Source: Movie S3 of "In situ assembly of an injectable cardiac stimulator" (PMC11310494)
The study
The authors make a solution of a conductive polymer (A5, a PEDOT-S variant) and a thiophene trimer (ETE-BuSA) that gels in tissue. A 1.0 V bias for 5 min then turns the gel into the electrode called eBICS. They test it on zebrafish and chicken embryo hearts.

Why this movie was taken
It is an ex vivo test on a four-chambered heart. The heart was dissected from a chicken embryo (embryonic day 14 in the methods) and kept in a dish of Howard Ringer's solution at 37 °C. 5 µL of solution was placed on it so that the eBICS touches the atrium. The dark material is eBICS; a metal microelectrode contacts it and a counter electrode sits in the solution. There is no fluorescent marker; it is a single colour view. Stimulation is by 4 V square pulses, 10 ms wide; their rate and on/off times are not given for this movie. No clock or scale bar is seen in the two frames shown; many frames are repeats.

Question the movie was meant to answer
Does the beating of the heart change, or not, when electrical pulses are delivered through eBICS touching the atrium?

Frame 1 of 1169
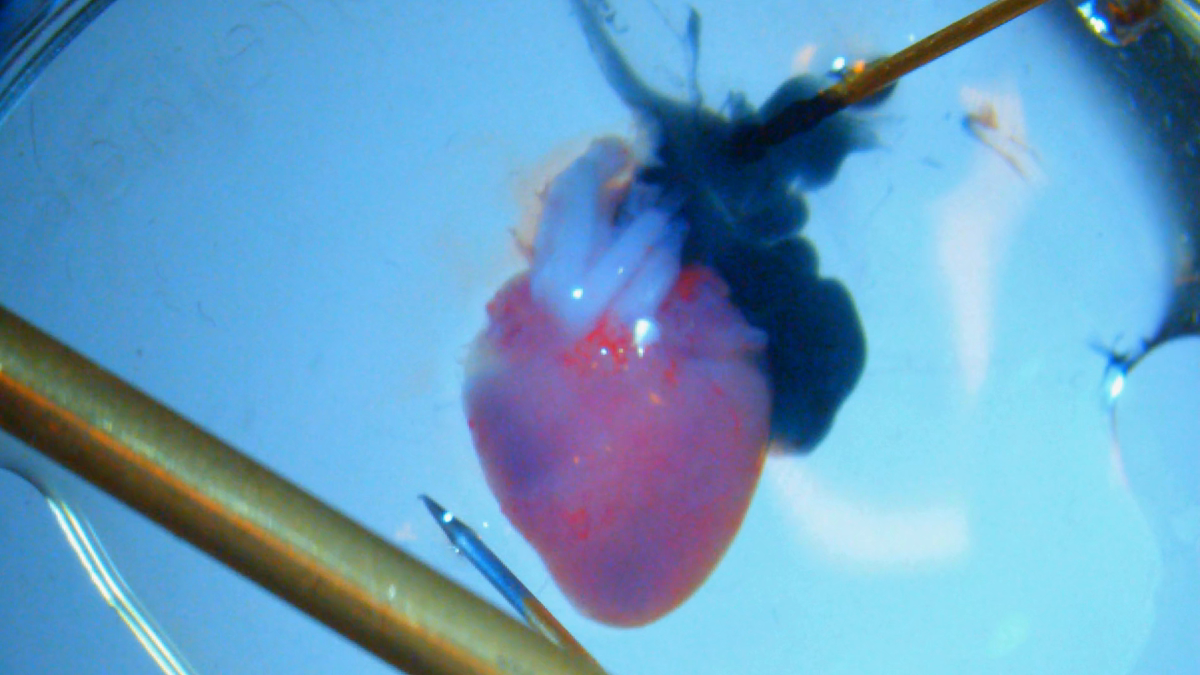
This is an isolated four-chambered chick heart that can generate its own beat without nerves or circulation. In hearts of this stage, pacemaker cells near the right atrium's venous inlet depolarise spontaneously. Gap junctions carry the action potential through the atria, the atrioventricular junction delays it, and the conduction system then spreads it through the ventricles. In each myocyte, calcium entry and release turn that voltage change into contraction.

Here the ventricles form the smooth cone tapering to the apex, and the pale great arteries leave its base. The lobed tissue on either side of the arteries, separated from the ventricles by a groove, is the two atrial appendages, so part of each atrium can be watched. With the arteries in front this is probably the ventral face, which would make the atrium next to the eBICS the left one and the atrium on the opposite side the right. The dark eBICS lies beside and behind the near atrium and reaches the upper ventricular wall, with the metal microelectrode embedded in it.

The experiment asks whether pulses through this gel can depolarise atrial myocytes to threshold and so take over the rhythm. Ventricular following would then depend on atrioventricular conduction, although current could also reach the ventricle directly, given the gel's extent.

The ventricles look full and well shaped, but one still frame cannot show whether the heart is beating, its phase, or whether pulses are on.

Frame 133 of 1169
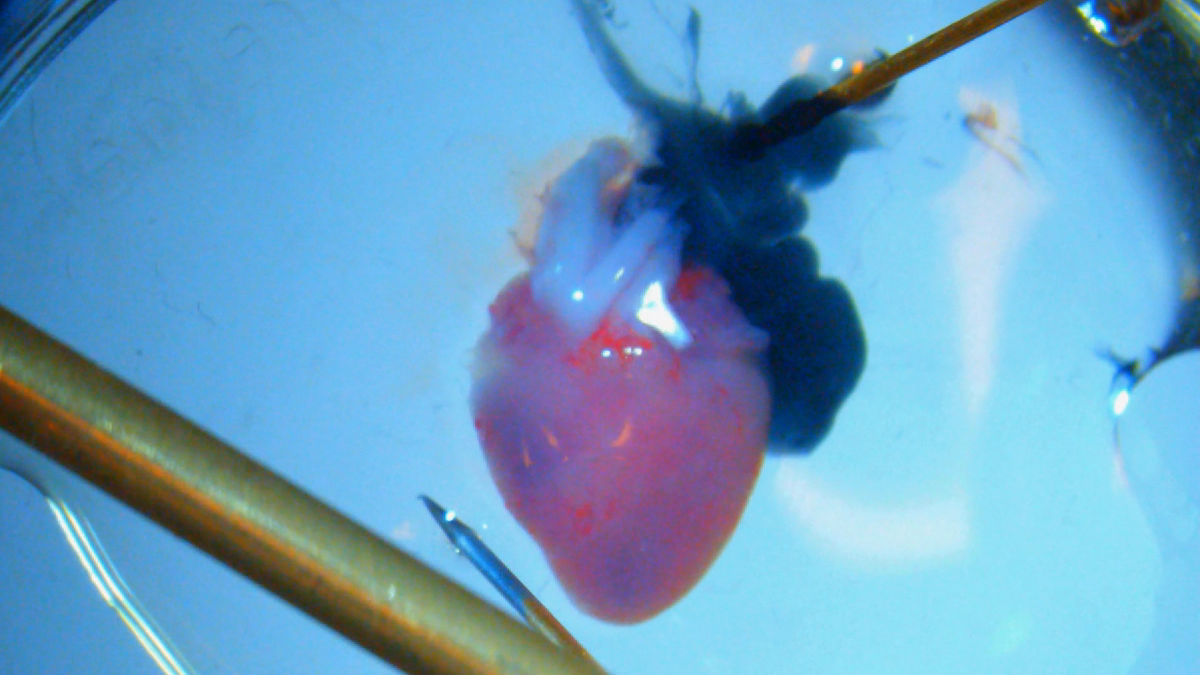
The heart fires a normally ordered beat at the end of this interval: the atria draw in first and the ventricles follow. Until about frame 115 the whole heart is still. At 119 the atrial appendage opposite the eBICS moves slightly inward and the base shifts with it. Around frame 131, about 12 frames later, the ventricles contract: both lower flanks move in, narrowing the lower ventricle by about 7%, and the apex lifts. The gel stays put, so this is shortening of the wall rather than drift of the whole heart.

That order is what an impulse started in the atria and delayed at the atrioventricular junction would give. It makes direct stimulation of the ventricle unlikely for this beat, though a slight early ventricular shift in the same frames means fluid or early ventricular motion may contribute. Calcium release in the myocytes then drives the shortening.

The dark areas in the flank and at the apex are probably fluid or residual blood seen through the wall, and the flank one pales as the cavity is squeezed. If the arteries mark the ventral face, the flank opposite the gel is the right ventricle. Whether the atria fired from their own pacemaker or from a pulse cannot be told from this beat alone.

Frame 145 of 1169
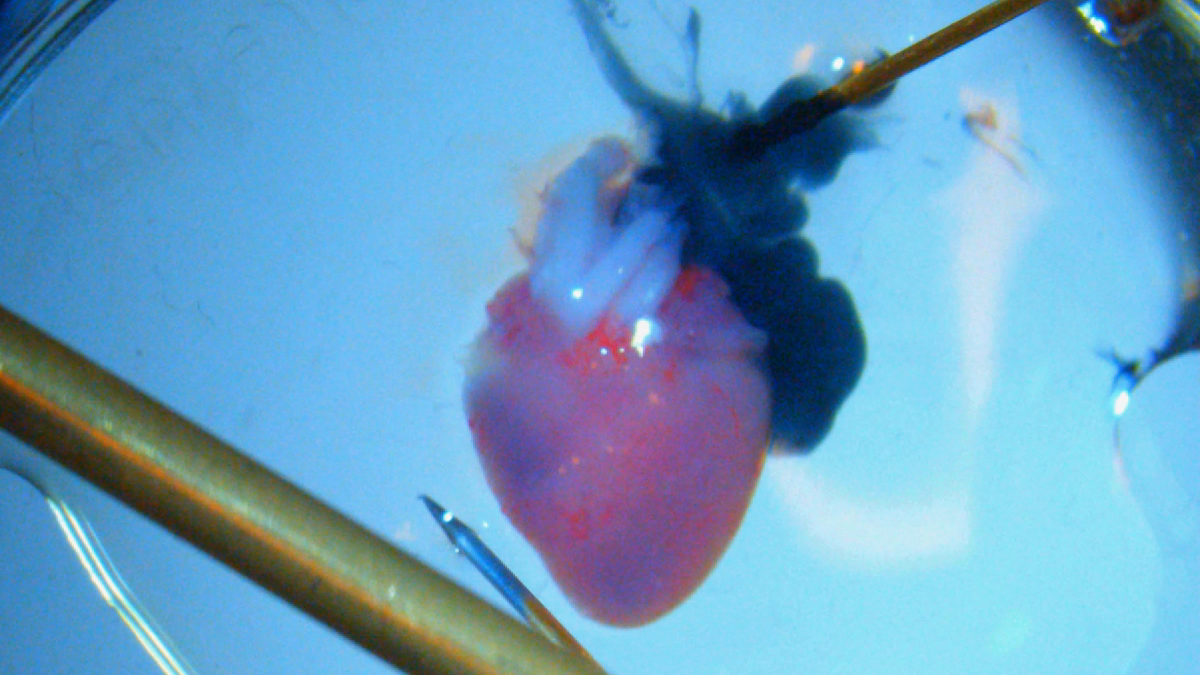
The ventricles are relaxing, which completes the beat seen at frame 133. The flank opposite the eBICS moves back out, the apex settles lower, and the dark area in that flank deepens again. That reversal supports reading it as cavity contents seen through a thinner, relaxed wall.

The two sides do not relax together. By frame 137 the flank opposite the gel has regained more than four fifths of its inward movement, whereas the gel-side margin has regained only about half; by 145 both are close to their resting position. Underneath, myocytes are presumably clearing calcium into the sarcoplasmic reticulum through SERCA and out of the cell through sodium-calcium exchange, so cross-bridges detach. The gel-side wall is probably the thicker left ventricle, which could stay contracted longer; later activation or restraint by the gel would look similar. With no circulation to fill it, the ventricle probably reopens by elastic recoil, drawing back residual fluid or Ringer's solution.

No second contraction of atria or ventricles follows in this short stretch.

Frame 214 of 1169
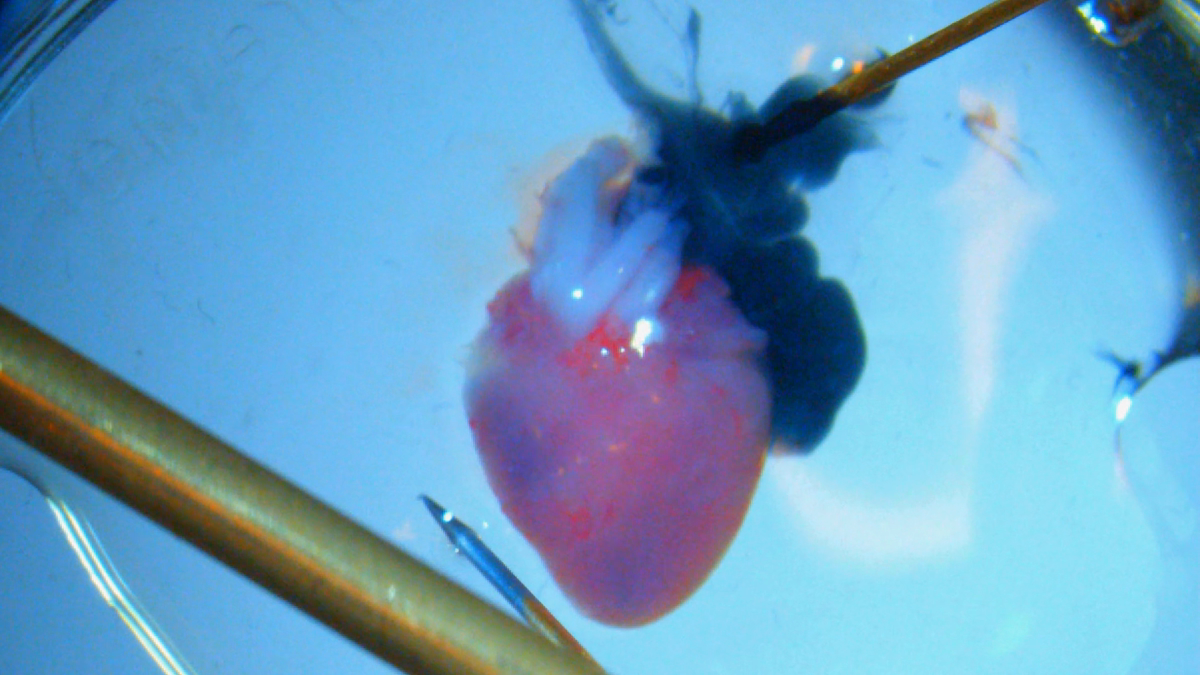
The ventricles rest in diastole, and near the end of this stretch the atria contract ahead of the next beat. From frame 145 to about 191 nothing moves. Ventricular myocytes are presumably sitting at a stable resting potential, held by inward-rectifier potassium current with cytosolic calcium low.

At about 197 the atrial appendage opposite the eBICS draws in and the arterial roots shift, while the apex and lower ventricular margins hold still. The motion fades by 205, and by 209 only a slight shift of the flank and base remains. This is probably an atrial contraction without an accompanying ventricular one so far, as expected while the impulse is held at the atrioventricular junction.

Apart from that, no atrial movement appears in the pause. The long interval therefore points to slow firing of the pacemaker rather than to atrial beats that fail to reach the ventricle. Lack of coronary perfusion is a likely reason: isolated chick hearts of this day show a much lower heart rate, with a trend toward longer atrioventricular delay, when they are not perfused (PMC11427115).

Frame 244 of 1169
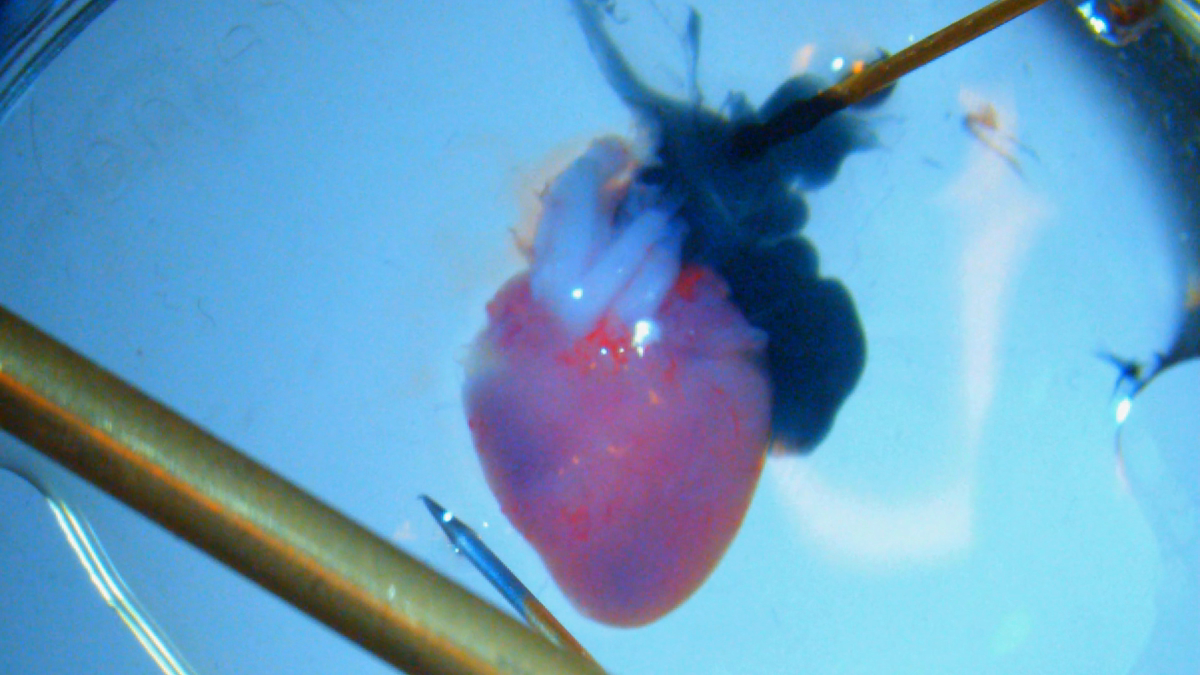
The ventricles fire a second beat and return to rest. In the image held from about frame 215 to 220, both lower flanks are drawn inward, the lower ventricle is about 8% narrower and the apex has lifted, much as in the first beat. By 224 most of the wall has relaxed, with the gel-side margin again the last to return, and the resting form holds through 244.

This contraction comes about 18 frames after the atrial movement at 197, longer than the lag of about 12 in the first beat, though the picture is refreshed only every six frames or so. Atria first and ventricles second, twice in a row, supports an impulse that starts in the atria and is conducted through a slow atrioventricular junction.

The beats are about 84 frames apart. The myocytes recover their excitability and calcium stores fully in that time, since the second contraction is as large as the first. Slow pacemaker firing is the simplest reading. Slow pacing through the gel cannot be excluded from two beats, and the regularity of the rhythm is not yet known.

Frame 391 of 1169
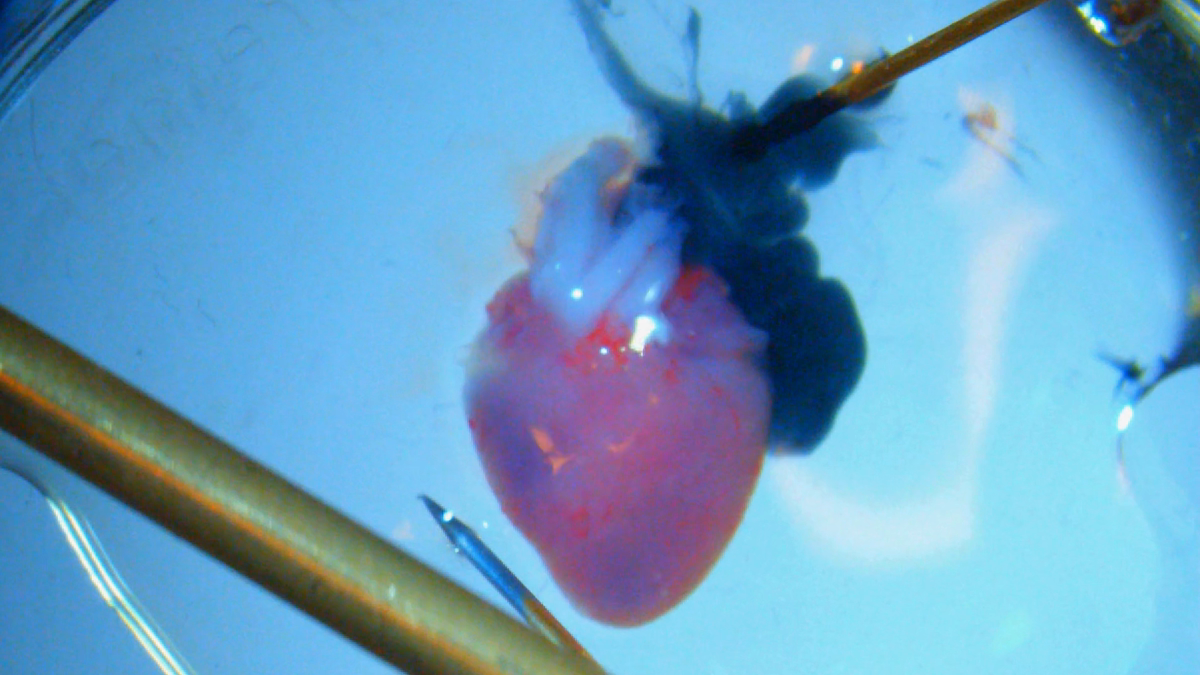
The heart beats once in this interval, just before its end, and at frame 391 the ventricles are finishing relaxation. From 244 to about 359 neither atria nor ventricles move, so the myocytes are probably at rest with low cytosolic calcium.

At 365 the atrial appendage opposite the eBICS draws in and the arterial roots shift, while the apex and lower margins stay still. The ventricles follow at about 385, some 20 frames later: both flanks move in, the lower ventricle narrows by about 7% and the apex lifts. By 389 the flank opposite the gel is nearly back, while the gel-side margin still lags. The brighter glints at 391 are left by this beat as the curved wall and the fluid film over it settle.

The interval from the previous beat is about 170 frames, twice the one before, so the rhythm is sparse and irregular. No atrial contraction occurred in between without a ventricular one, so the missing beat is better explained by an unsteady pacemaker than by intermittent atrioventricular block. All three beats so far have the same size and the same atria-first order.

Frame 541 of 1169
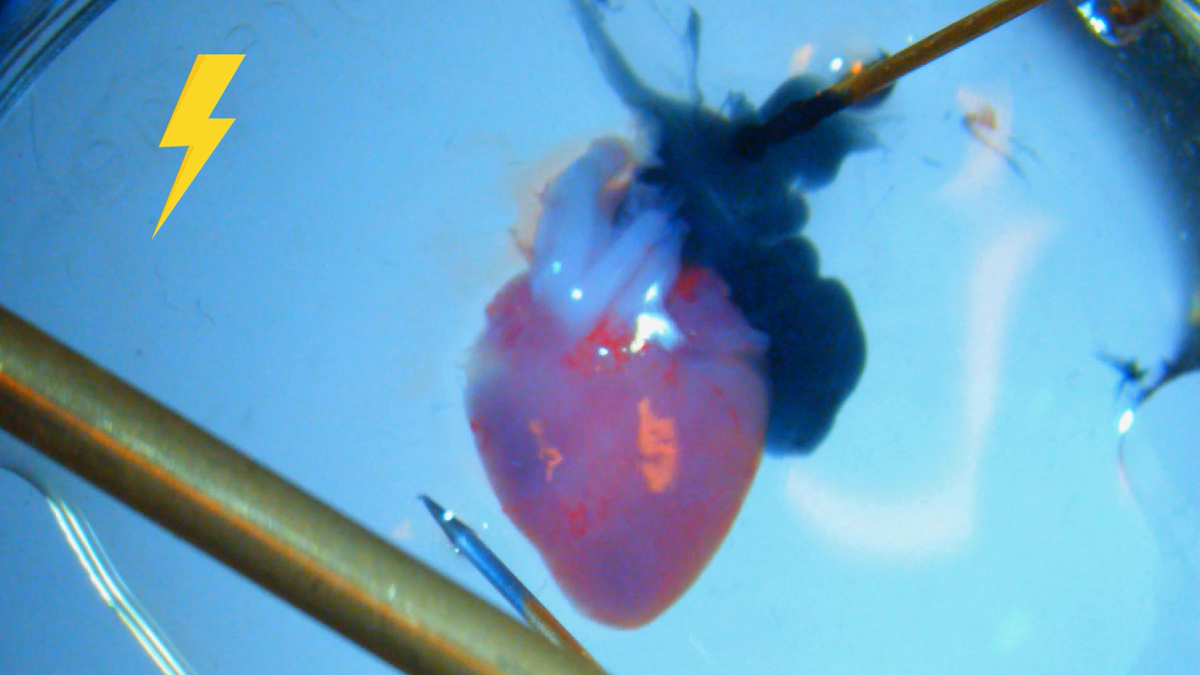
Stimulation through the eBICS probably begins, and the ventricles respond at once. The heart rests from about frame 400 to 497; the lightning-bolt marker appears at 501. At 505 the atrial margin, base and flank shift slightly, and by 509 the ventricles contract, narrowing by about 7% as in the earlier beats. No marker was present during those beats, so they were probably spontaneous. The lag from first atrial movement to ventricular contraction is only about four frames here, against 12 to 20 before, which fits a driven beat better than another spontaneous one.

The ventricles then fail to relax fully. From 515 to 541 the lower ventricle stays about 5 to 7% narrower than at rest in every image, mainly because the gel-side wall remains drawn in, while the flank opposite makes only small movements and the apex is back down. Glints on the ventricular face enlarge because the wall has a new curvature.

A likely reason is that excitation now arrives before calcium has been cleared, so contractions partly fuse. The gel-side bias could mean direct current into the ventricle next to the gel, although that wall also relaxed last in spontaneous beats. Separate beats cannot be counted here with images six frames apart.

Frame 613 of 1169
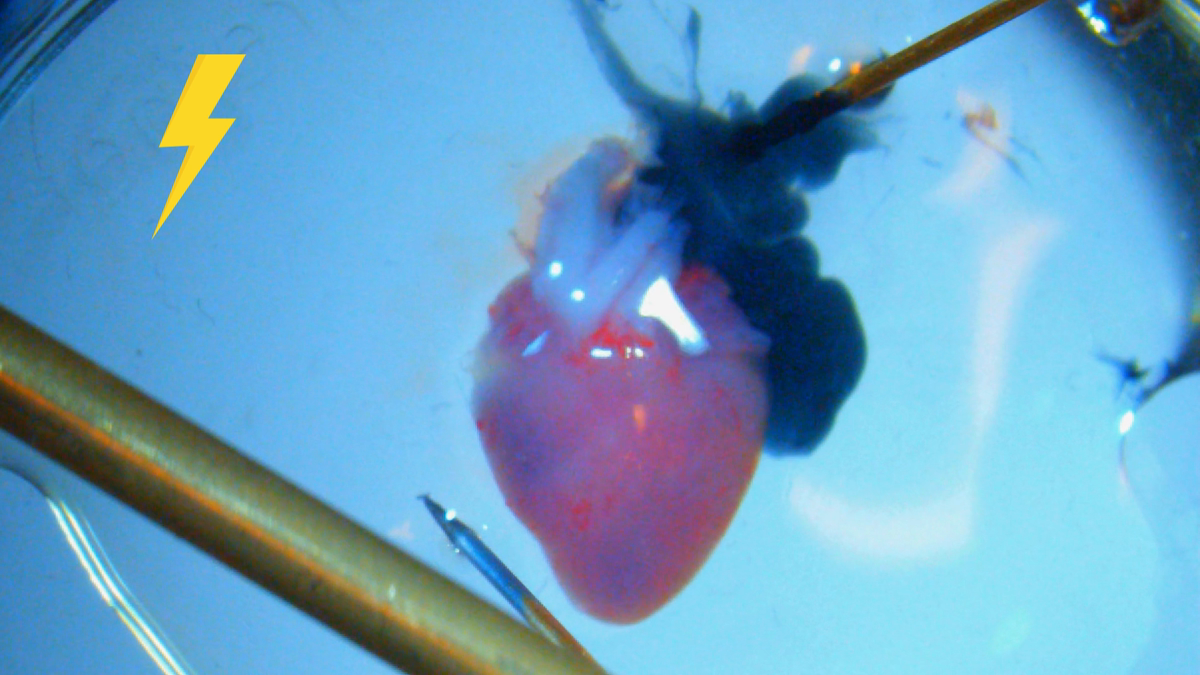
The ventricles beat rapidly under the stimulation marker. The flank opposite the eBICS draws in at about frames 557, 575, 587 and 611, giving intervals of roughly 18, 12 and 24 frames, against 84 to 170 between the spontaneous beats before the marker. A smaller inward movement at 545 may be another beat. The picture is refreshed only every six frames or so, so these intervals are rough and beats could still be missed.

Until about 595 the heart does not return to its resting width between beats: the gel-side wall stays drawn in while the opposite flank moves in and out, and at 557 and 587 the apex barely lifts. Around 599 relaxation becomes more complete, and the beat at 611 is the first full one, with both flanks in, the apex raised and the lower ventricle about 13% narrower, nearly twice the narrowing of the spontaneous beats.

Short intervals leave little time to clear and reload calcium, which could explain the partly fused, uneven beats; once spacing lengthens, myocytes loaded with extra calcium would contract more strongly. This makes pacing by the pulses likely. Whether excitation enters through the atrium or directly through the gel-side ventricle is not shown, because at this rate atrial and ventricular movements overlap.

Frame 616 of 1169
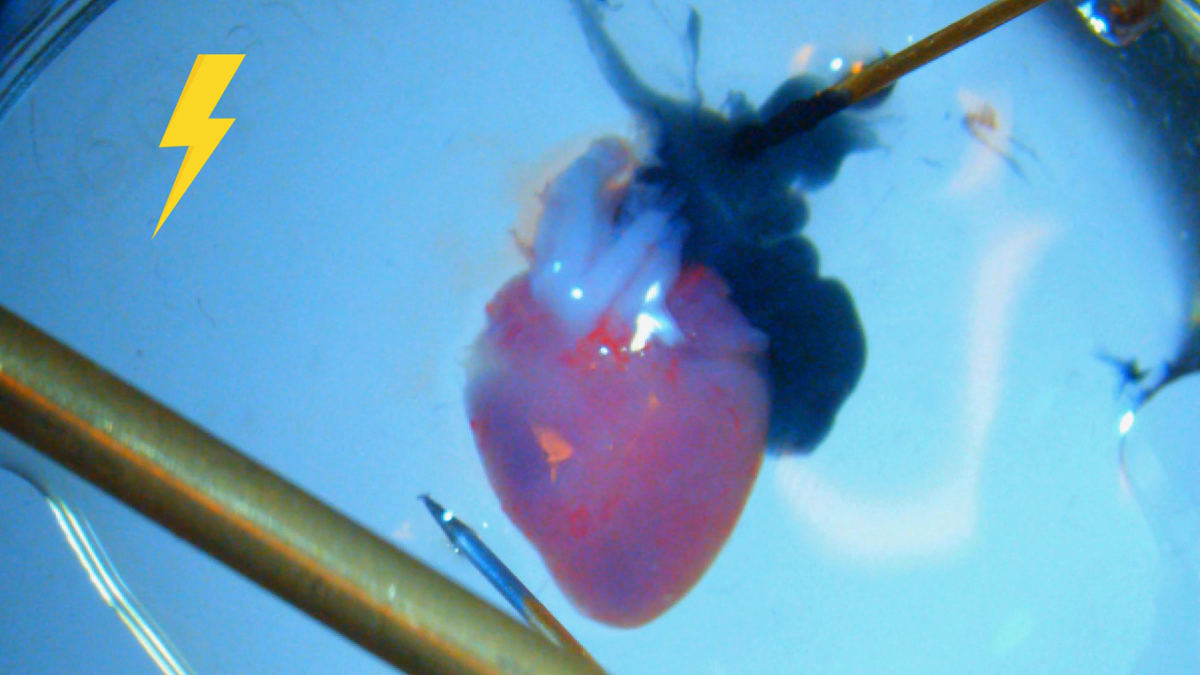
The ventricles are relaxing from the contraction caught at frame 613. Within one refresh of the picture the flank opposite the eBICS moves most of the way outward, its dark cavity area deepens, and the apex settles lower. A red patch fixed in the lower ventricular wall shifts towards the apex, so the ventricle is lengthening as well as widening, while the gel stays still.

The quick recoil of that flank implies that calcium removal and cross-bridge detachment still work under the bolt marker. Relaxation is not complete, however: the gel-side margin has regained only about half its travel and the lower ventricle remains about 5% narrower than at rest. A slower gel-side wall was also present in the spontaneous beats, so it reflects the muscle or its attachment to the gel as well as any effect of the pulses.

One relaxation cannot show whether each beat follows a pulse.

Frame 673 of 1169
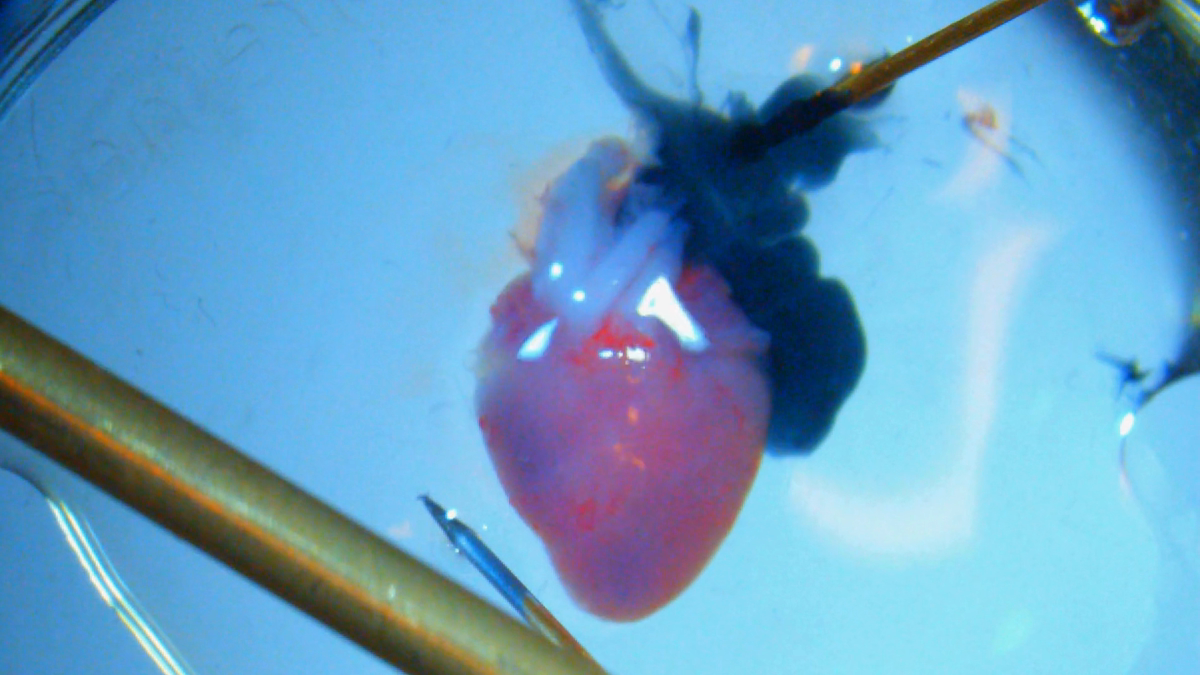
The ventricles beat twice, at about frames 635 and 671, and the stimulation marker disappears between these beats, at about 662. Both are strong contractions, with the lower ventricle about 13% narrower and the apex raised. Between them the ventricles relax almost fully, to within 1 to 2% of their resting width by 659, for the first time since the marker came on.

The interval from the beat at 611 to 635 is about 24 frames; the next is about 36. No contraction appears from 641 to 659 although the marker is still on, so either the pulses had become sparser or some failed to capture.

The origin of the 671 beat is open. The spontaneous beats before stimulation were each preceded by atrial movement 12 to 20 frames earlier, but none shows in the images at 659 and 665. The beat comes about nine frames after the marker goes off, and the first contraction came about eight frames after it went on. It may therefore be the response to a last pulse, with the marker only loosely aligned, or an extra beat started in the ventricle, rather than a normally conducted pacemaker beat. It is the strongest contraction so far, as expected if rapid beating had loaded the myocytes with calcium and a longer interval then allowed more to be released.

